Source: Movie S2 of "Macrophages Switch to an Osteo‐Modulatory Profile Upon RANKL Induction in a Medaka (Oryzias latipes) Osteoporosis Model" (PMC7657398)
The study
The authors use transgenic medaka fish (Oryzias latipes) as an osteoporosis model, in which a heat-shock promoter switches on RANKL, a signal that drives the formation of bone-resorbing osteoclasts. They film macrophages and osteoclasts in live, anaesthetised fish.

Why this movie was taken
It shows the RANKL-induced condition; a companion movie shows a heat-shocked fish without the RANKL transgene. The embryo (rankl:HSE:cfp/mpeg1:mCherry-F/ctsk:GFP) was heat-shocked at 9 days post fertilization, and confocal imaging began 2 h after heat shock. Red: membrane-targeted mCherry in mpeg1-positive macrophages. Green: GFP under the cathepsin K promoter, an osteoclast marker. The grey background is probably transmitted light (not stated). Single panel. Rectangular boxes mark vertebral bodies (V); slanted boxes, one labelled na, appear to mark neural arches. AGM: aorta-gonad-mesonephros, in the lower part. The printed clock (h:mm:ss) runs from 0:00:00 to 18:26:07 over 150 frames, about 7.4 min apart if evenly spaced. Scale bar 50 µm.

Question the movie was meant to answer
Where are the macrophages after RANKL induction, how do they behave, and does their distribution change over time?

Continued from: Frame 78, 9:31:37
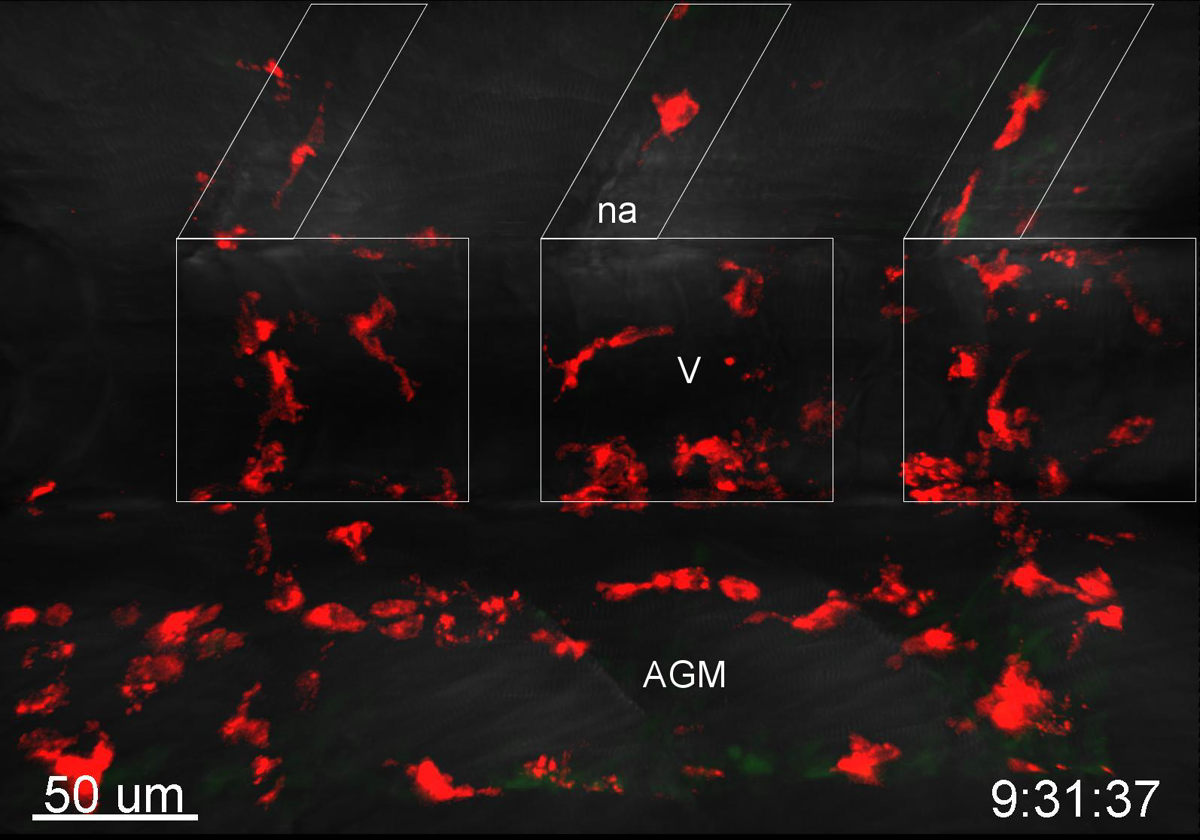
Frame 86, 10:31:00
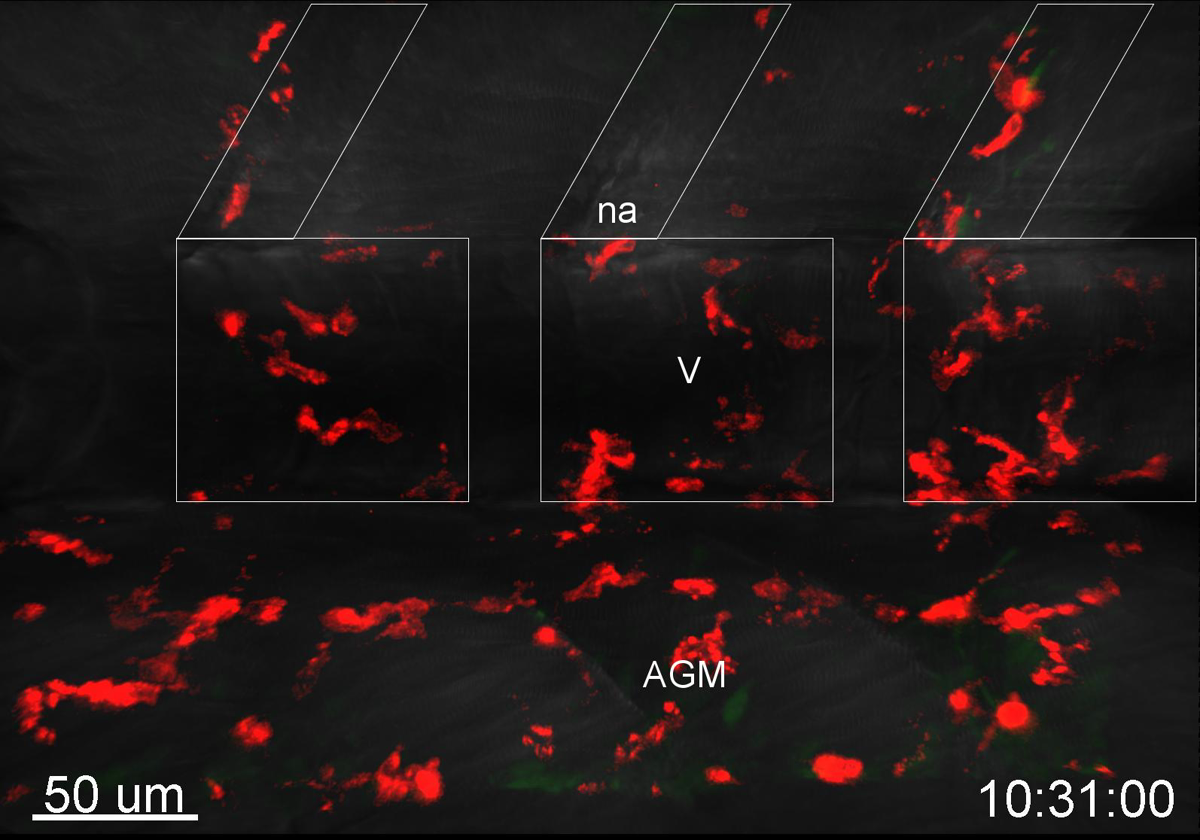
Macrophages now reach the vertebral column from above as well. The compact cell that lingered on the labelled neural arch elongates, moves to the arch base within about 20 minutes, and ends at the dorsal edge of the vertebral body, nearly 50 µm from its start. Its long stay was therefore a pause, not commitment. The cell that lingered on that body also leaves its site within a quarter hour, probably by joining other macrophages.

On the former pair's body, the chain toward the AGM breaks, yet about four macrophages remain, so occupancy outlasts the bridge. The labelled body's ventral macrophages briefly form a long band, then contract mainly into one cluster, while its newly populated neighbour stays crowded. There, an elongated macrophage straddles the ventral edge late on, probably entering from the AGM.

In the AGM below, a large irregular mass comes apart within about half an hour: neighbours move off and expose a round macrophage about 10 µm across, while smaller compact pieces part from its side. It stays round for the last half hour, with division, stress or a pause all possible. Macrophages still lack clear cathepsin K reporter signal, so osteoclast conversion remains unseen.

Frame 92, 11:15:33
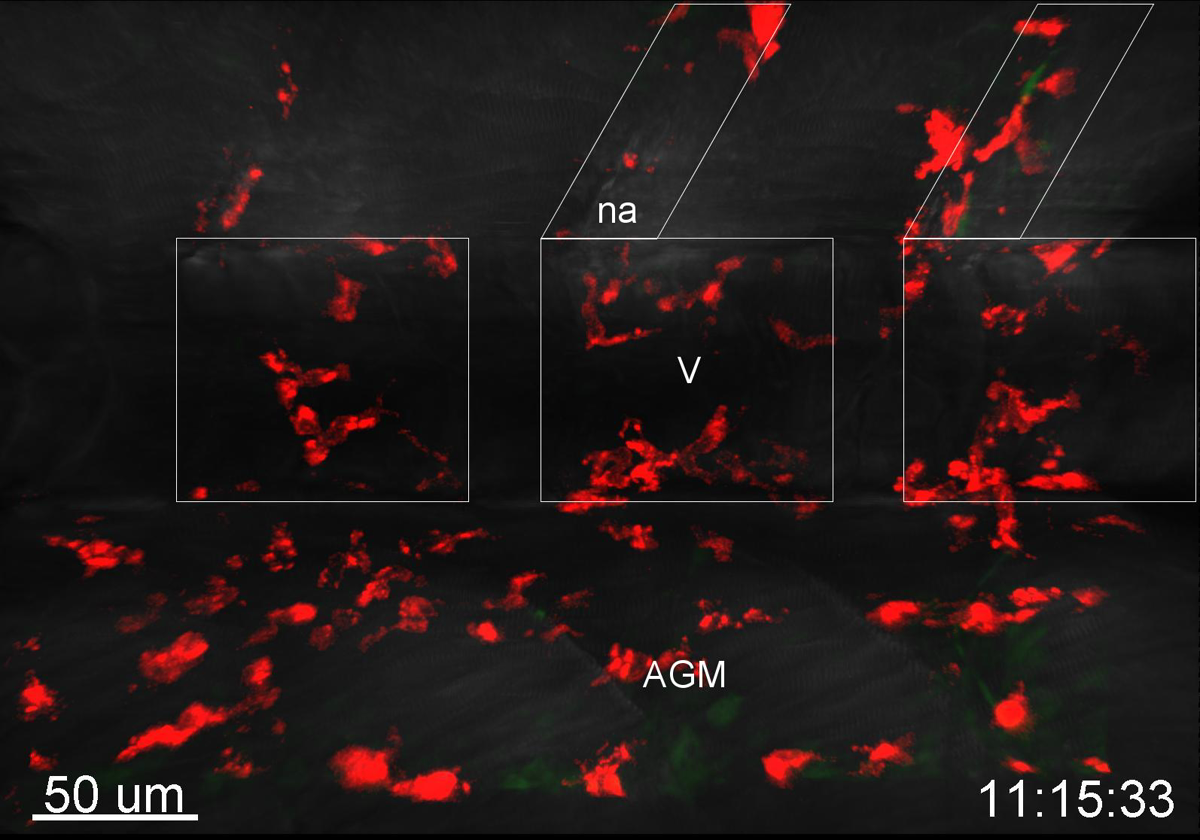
Macrophages in the AGM shift from clustered to dispersed, while those on the vertebral column keep rearranging. Below the former pair's body, large connected masses separate within about 45 minutes into many distinct cells, some nearer the bone, though no crossing is clear. Loosened contacts or a fading local cue could explain this.

The labelled body now gains a macrophage from above: the former arch cell lies along its dorsal edge for about 20 minutes, then probably moves inward. Its ventral cluster simultaneously opens into a branched network, while cells on the former pair's body repeatedly join and part, ending as a connected chain. On the crowded neighbour, a macrophage still straddles the ventral edge.

At that neighbour's arch, a large branched macrophage mass splits, one part moving out while another stays beside the cathepsin K reporter streak, which does not move. The rounded AGM macrophage stays round while small compact neighbours come back into contact with it, so neither a pause nor an unequal division can be excluded.

Two further reporter signals have become visible in the AGM, both stationary: a small spot beneath the labelled body and a thin process below the crowded body. Neither belongs to a moving macrophage, so they could be resident reporter-expressing cells or autofluorescence.

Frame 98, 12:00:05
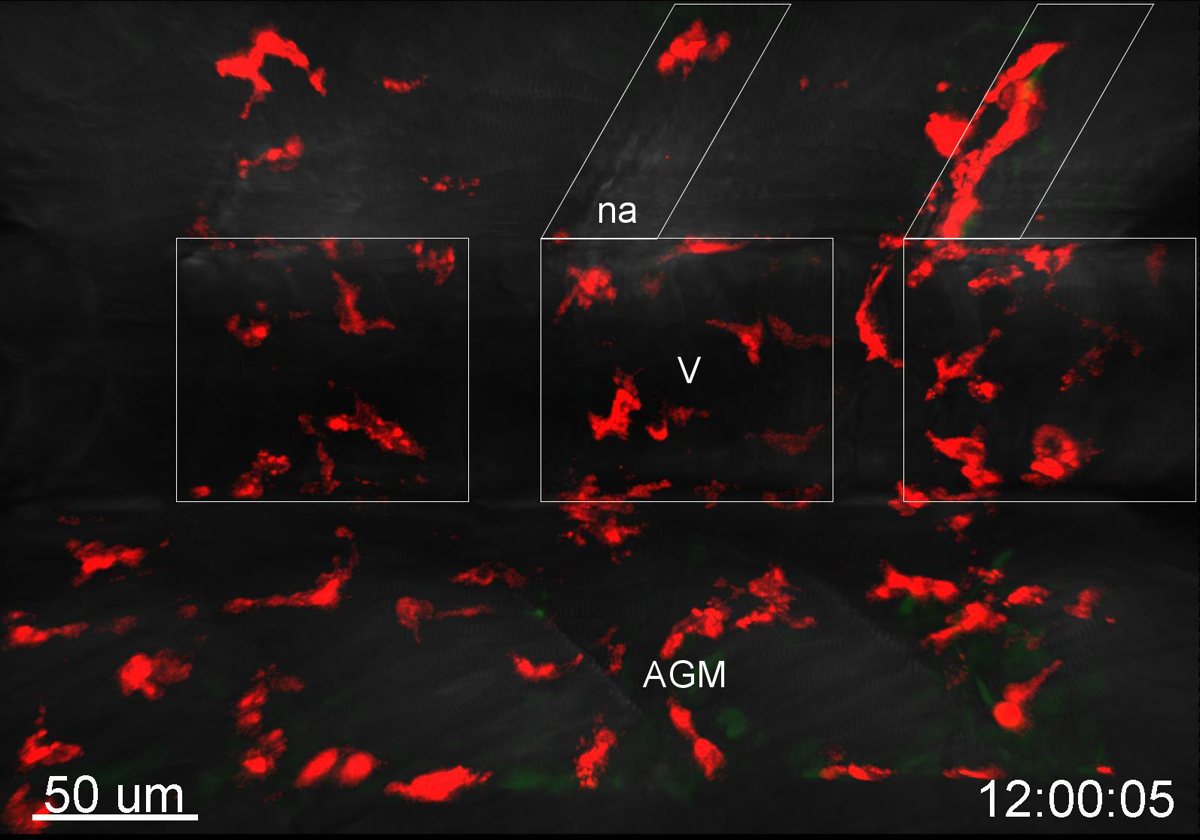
Macrophages gather strikingly at the neural arch above the crowded vertebral body. Separate branched cells there join within about 15 minutes into a continuous band roughly 65 µm long, reaching the arch base and persisting to the end. Cells probably aligned along the bone edge or an adjacent tissue boundary, but fusion cannot be distinguished from contact. The band crosses the stationary cathepsin K reporter streak, so their overlap is not evidence of new expression.

On the vertebral bodies, clusters instead open up. The chain on the former pair's body splits, and the labelled body's ventral network disperses as one macrophage moves about 20 µm dorsally. On the crowded body, a macrophage forms a closed ring about 15 µm across and keeps it for about 15 minutes; a cup folding around something it engulfs is as likely as an osteoclast's sealing ring, and it carries no reporter. Beside that body, compact intervertebral cells stretch into a crescent along its edge.

In the central AGM, macrophages become beaded, then string out dorsally without reaching bone. The long-rounded macrophage now appears to extend a process, favouring a pause over death, although a neighbour could be touching it. Occupancy persists despite turnover, without clear osteoclast conversion.

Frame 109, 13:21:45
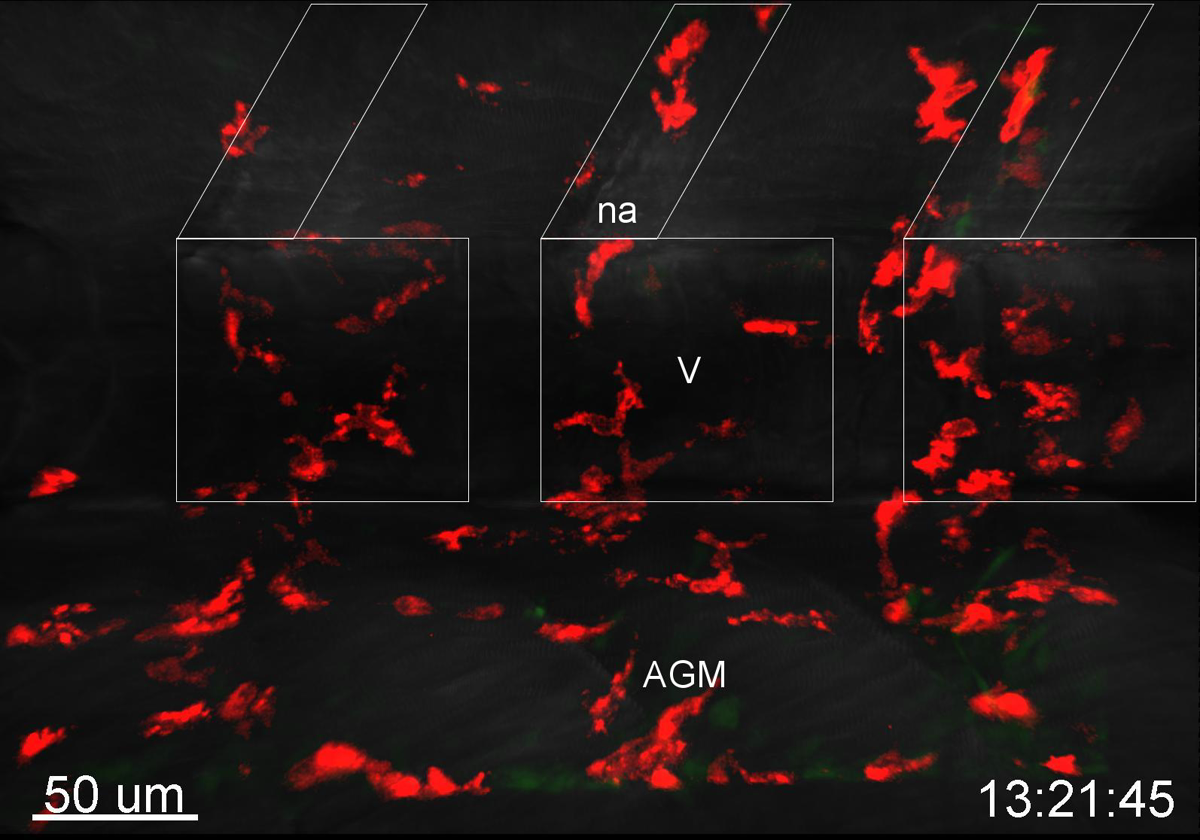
Macrophages dismantle the long band at the neural arch, which argues against lasting fusion. It separates over about an hour into an outer branched cell, an upper strand and a piece at the arch base. That piece has left the arch by the end, when a large macrophage occupies the dorsal corner of the crowded vertebral body, so it probably moved down onto bone. Faint cathepsin K reporter signal, no brighter than before, remains as the cells leave, supporting a stationary source.

The same body is also supplied from below: an AGM mass appears in the gap, and within about 15 minutes a macrophage reaches the ventral corner. Macrophages then line that edge and later spread into the ventral half, while an elongated cell still bridges back to the AGM.

On the labelled body, a macrophage crawls ventrally, stretches a long dorsal process, then leaves that spot within 15 minutes, again patrol rather than attachment. The long-rounded AGM macrophage now elongates, making death unlikely. Along the dorsal part of the labelled body, two dimly mCherry-marked patches gain a barely detectable reporter signal that passing macrophages lack. It is too weak to call conversion, but it is the first reporter signal on a vertebral body.

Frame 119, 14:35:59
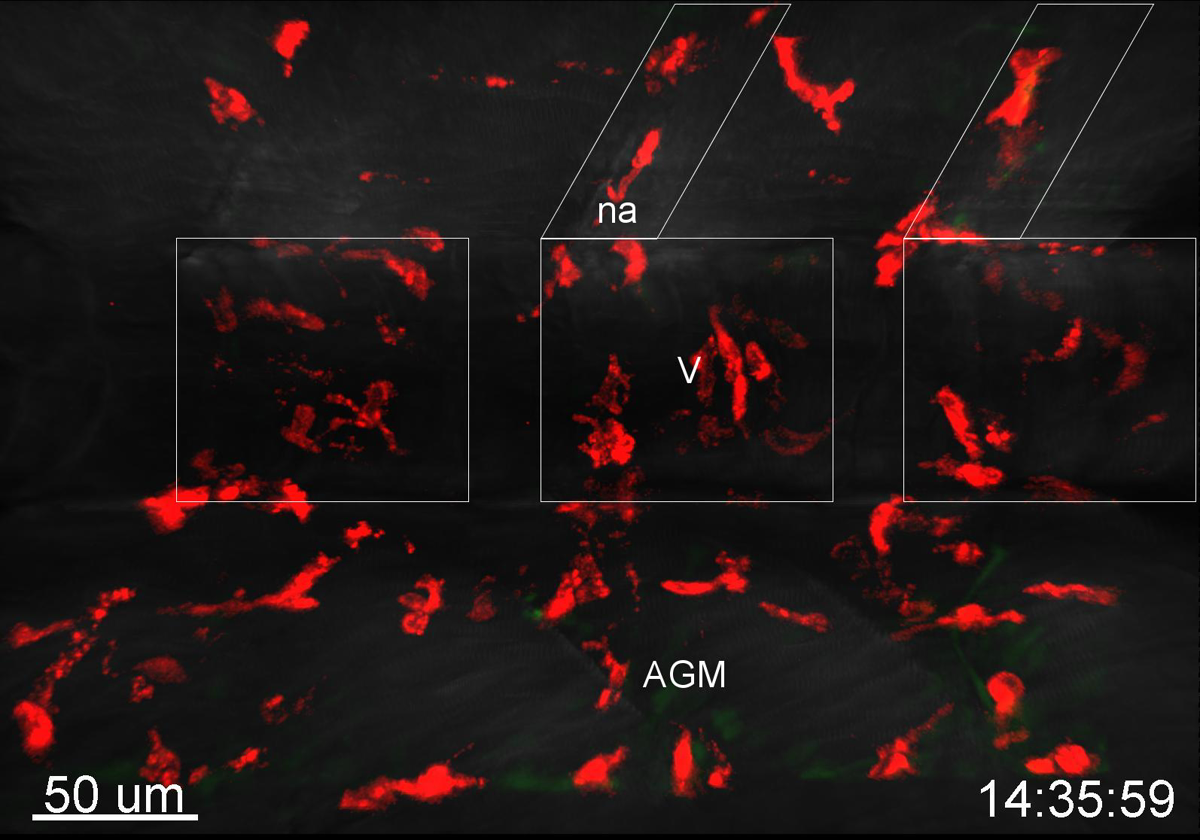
Macrophages shift between bones: the crowded vertebral body loses cells while the labelled one gains a central group. On the crowded body, the macrophage that had come down to the dorsal corner is gone from there by about an hour, as a mass appears at the arch base and then spreads into a band along it. It probably climbed back, so this route too looks reversible. The ventral half also thins.

On the labelled body, a macrophage crawls ventrally, rounds and curls by about 35 minutes, then stretches dorsoventrally beside a second cell; by the end about three lie in parallel. Arrival from deeper tissue or division could explain the extra cells. Shared alignment suggests a common surface or cue.

Beneath the former pair's body, a short column of AGM macrophages reaches toward the ventral corner, and cells then line that edge, consistent with continued supply from below. At the crowded body's arch, cathepsin K reporter signal still overlaps macrophages only where the stationary streak lies. On the labelled body, the two faint dorsal reporter patches persist with dim mCherry among them, so conversion there is possible but unproven.

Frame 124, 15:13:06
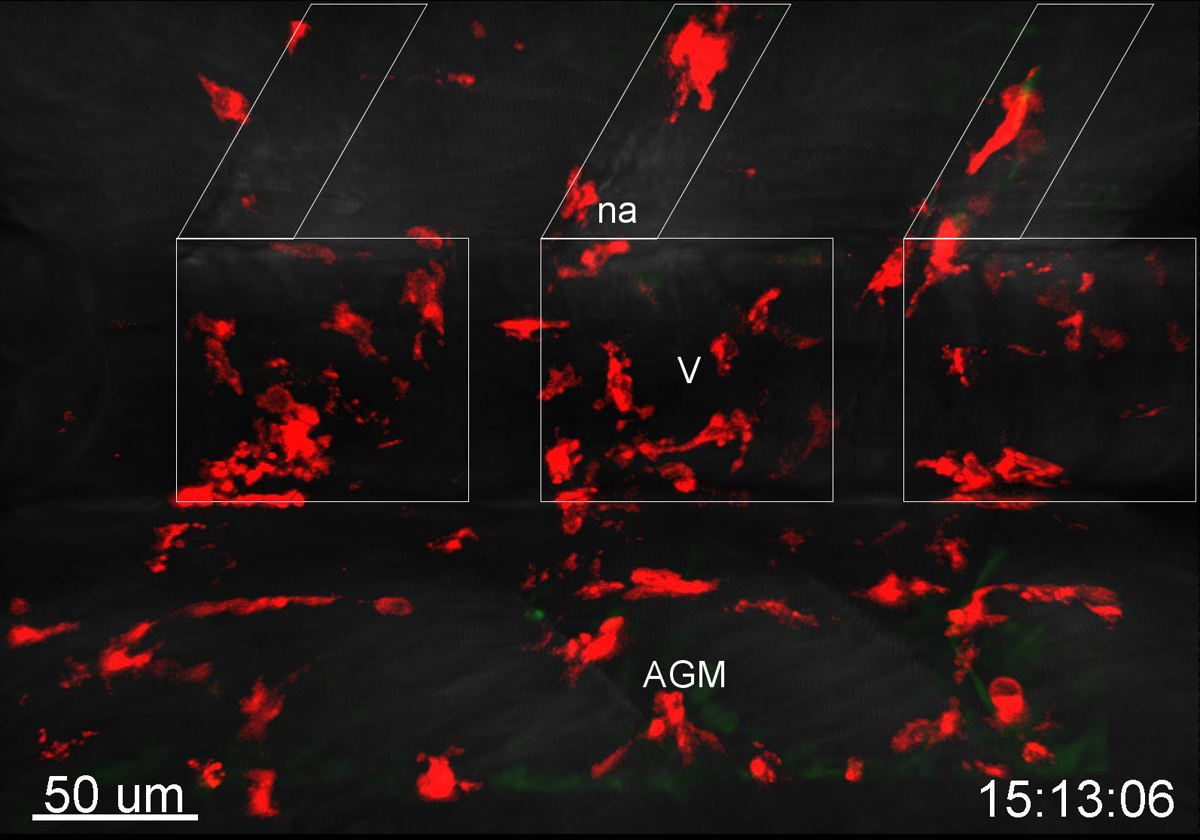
Macrophages move from the AGM onto bone in a rapid burst, giving the clearest view yet of the route to the former pair's vertebral body. AGM cells gather beneath it, link into a chain across the gap by about 22 minutes, then largely clear the gap. The ventral half ends with a dense mass roughly 45 µm across, probably built from these arrivals and cells already on the bone. Timing and direction favour real migration, but cannot say whether RANKL or another cue drives it.

Beneath the labelled body, a similar column briefly bridges the AGM and ventral corner, where a compact macrophage remains. Its aligned trio breaks up, and one curls, then stretches ventrally, so that alignment was temporary. Another macrophage slips from its dorsal corner into the intervertebral region, so exit accompanies entry.

At the crowded body's arch, the basal band breaks up and a macrophage extends back onto the vertebral body, while an elongated neighbour overlaps the unchanged cathepsin K reporter streak. On the dorsal labelled body, reporter signal now brightens in a compact body that still contains mCherry puncta and in a flat one at the edge, so early osteoclast conversion may be starting in a few cells that move little.

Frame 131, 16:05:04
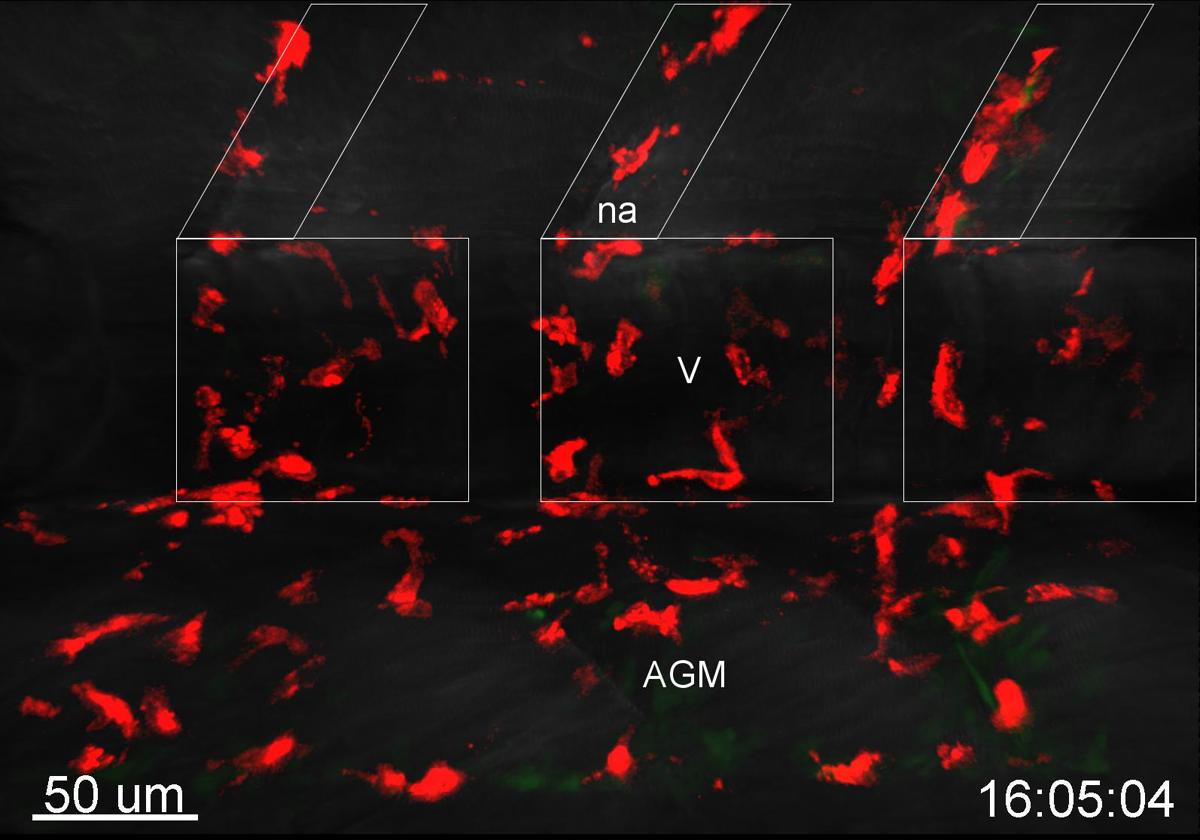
Macrophages on the former pair's vertebral body disperse, so the mass built there in the last burst was a temporary gathering. It loosens over about 20 to 40 minutes into separate cells across the body, while others line its ventral edge. The AGM beneath fills with distinct macrophages, so some probably went back down, though no single return can be traced.

At the crowded body, supply from the AGM continues. A macrophage stretches across the gap by about 22 minutes and reaches the ventral corner about 15 minutes later. Another AGM macrophage then extends upward behind it, and together they form a column. Meanwhile a cell at the ventral edge elongates dorsally and probably advances about 20 µm within minutes.

On the labelled body, a macrophage stretches along the ventral edge, then bends dorsally, consistent with surface probing. The large arch mass above it breaks up, while cells on the crowded body's arch realign into a chain over the unchanged cathepsin K reporter streak. The compact reporter-positive body on the dorsal labelled body is now clear, with mCherry filling part of it. That makes it a candidate early osteoclast, although it stays almost in place, so a macrophage lying over a stationary source is not excluded. The mobile macrophages show no reporter.

